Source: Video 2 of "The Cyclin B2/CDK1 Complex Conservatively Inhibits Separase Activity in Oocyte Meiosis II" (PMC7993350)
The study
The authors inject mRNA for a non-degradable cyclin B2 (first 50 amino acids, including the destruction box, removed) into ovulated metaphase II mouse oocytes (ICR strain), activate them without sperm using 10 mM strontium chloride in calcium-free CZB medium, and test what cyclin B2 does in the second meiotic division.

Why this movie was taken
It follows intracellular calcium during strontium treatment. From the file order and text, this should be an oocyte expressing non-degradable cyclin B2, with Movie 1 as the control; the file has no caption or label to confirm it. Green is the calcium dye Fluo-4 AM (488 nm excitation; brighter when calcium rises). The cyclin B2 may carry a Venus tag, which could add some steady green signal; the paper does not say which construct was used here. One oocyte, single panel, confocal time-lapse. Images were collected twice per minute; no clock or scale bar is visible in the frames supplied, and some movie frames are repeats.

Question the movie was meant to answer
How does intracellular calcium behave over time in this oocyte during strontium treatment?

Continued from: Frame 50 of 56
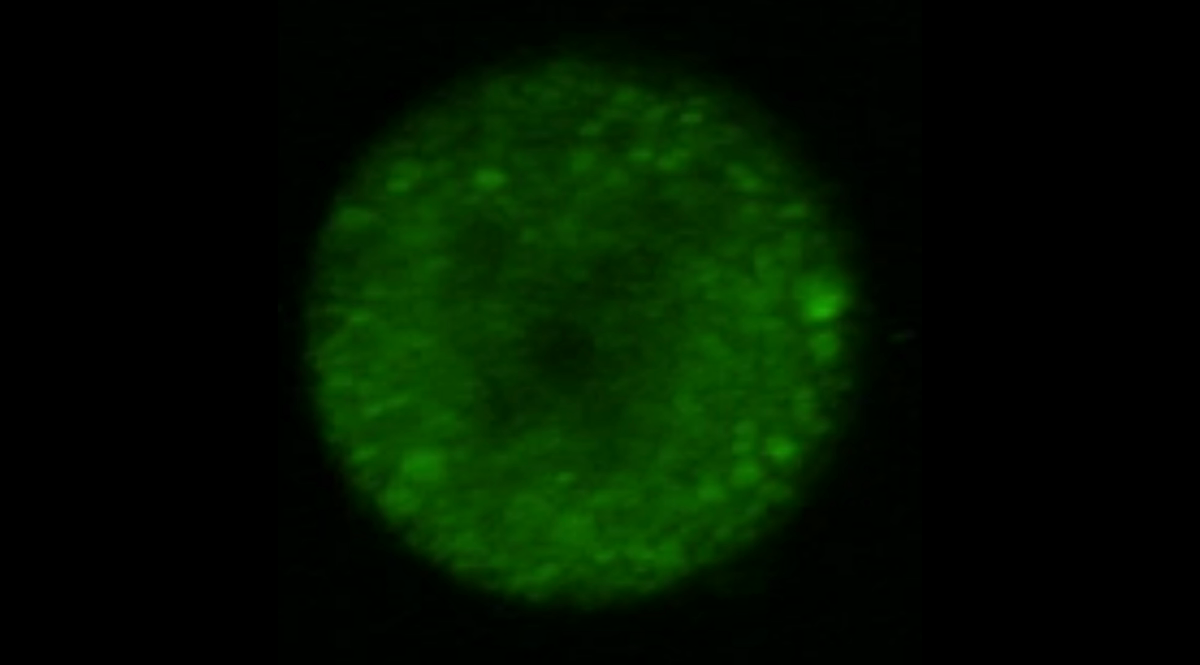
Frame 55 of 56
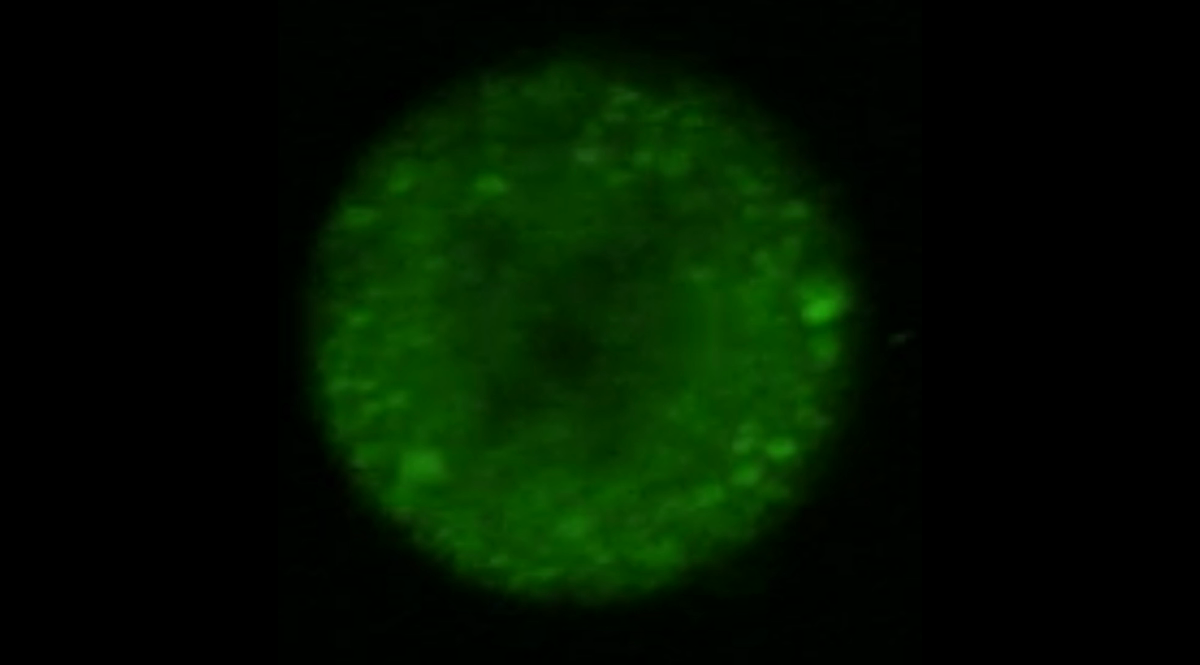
The oocyte ends the record between releases. Fluo-4 stays low through the cytoplasm, only about 1% below its level at the start of this stretch and close to the level before the second rise, with no wave and no third rise. The last two views are nearly identical and may repeat one time point, so this adds a minute or a little more of quiet, well within the gaps reported for activating mouse oocytes.

SERCA is probably still refilling the endoplasmic reticulum while the IP3 receptors recover. The return to a low resting level means the cell is still clearing calcium well and is not sliding into a sustained rise, which in other work precedes lysis in some strontium-treated mouse eggs (PMC7846092). The cytoplasm looks smoother here without brightening, another sign that smoothing alone does not produce an apparent rise. The larger cortical puncta mostly keep their places, as dye-loaded organelles would.

The signal upstream of meiotic exit is therefore working in this oocyte; whether stable cyclin B2 changes its size or spacing needs many cells and controls. No furrow or second polar body appears in this section, but so short a record cannot show meiotic arrest.

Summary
Strontium stands in for sperm: it enters the oocyte and sensitizes IP3 receptors, so the endoplasmic reticulum can release calcium repeatedly while SERCA refills it between rises. Downstream, calcium activates CaMKII, which triggers Emi2 loss and lets the APC/C degrade cyclin B. This pathway is known from other work; the movie shows only Fluo-4. About one frame in three repeats the one before, so at two images per minute the record covers roughly 18 minutes; this and the times below are estimates.

Fluo-4 was low and even through frame 17. It jumped by about 23% in one step at frame 19 (about 6 minutes), held a slowly sagging plateau through frame 26, and fell back by frame 29, a rise of about three minutes. It stayed low through frame 41, jumped again by about 19% at frame 43, held near its peak through frame 49, and dropped in one step at frame 50, a rise of about two and a half minutes. It was low at frame 55. Both jumps were nearly equal in all parts of the cytoplasm, including the dye-poor centre. No wavefront, furrow or second polar body was visible.

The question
The movie answers it: calcium rises and falls twice, with onsets roughly eight minutes apart. Frames 17, 19, 26, 29, 41, 43, 49 and 50 show the two cycles best. The faint body beside the oocyte did not change as the cytosol jumped, and the large cortical bodies gained only about half as much, so a change of image gain is excluded; focus drift is slow and cannot make steps that reverse. In other work, rises in activating mouse oocytes last about two minutes, with ten to twenty minutes between them (PMC7429721), so the durations are ordinary and the spacing is somewhat short. The displayed height is modest and is not a calcium measurement: trapped dye, strontium binding, a Venus tag and display scaling could all alter it.

Movie 1, the presumed control, shows sudden rises of similar fractional size (about 18–30%), but on a signal that more than doubles and does not return to its start. Nothing here shows that stable cyclin B2 blocks release, but one oocyte of each kind cannot reveal a subtler effect. A failure to leave meiosis II would then have to lie downstream of the calcium signal. Companion movies fit this: in the frames viewed, the Movie 3 oocyte separates its chromosomes and forms a polar body, while the Movie 4 oocyte, which carries a strong green signal, shows neither in four and a half hours.

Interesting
1. The oocyte's rim gains strongly bright bodies: about 5–10 stand out in the whole section up to frame 17, with half or more of the most distinct ones at frame 17 lying away from the rim, against 20–30 by frames 50–55, three quarters or more at the rim. Faint small puncta remain about as numerous. Dye-loaded organelles may be gathering at the cortex, or drift may reveal different ones. Confidence is moderate that the pattern changes, low on the cause. Test with z-stacks, endoplasmic reticulum, mitochondrial and lysosomal markers, and a dextran-linked dye that stays cytosolic.

2. The oocyte's off-centre dye-poor region persists throughout, yet brightens by the same fraction as the rest in both rises (about 25% and 22%). The calcium rise therefore probably reaches it, and it holds less responsive dye or loses light with depth; light from the cytoplasm above and below could also contribute. Test with an inert fluorescent dextran, organelle markers and DNA stain.

3. The oocyte's profile shrinks by about 7% in radius, its edge becomes about two and a half times softer, and the faint neighbouring body, perhaps the first polar body, fades away. All three progress steadily across both calcium cycles, so a section drifting away from the equator is likeliest; true shrinkage alone should not blur the edge. Confidence in drift is moderate to high. Drift probably explains some of the slow baseline decline, not the jumps. Test by measuring volume in z-stacks with a membrane marker, alongside a ratiometric calcium dye.

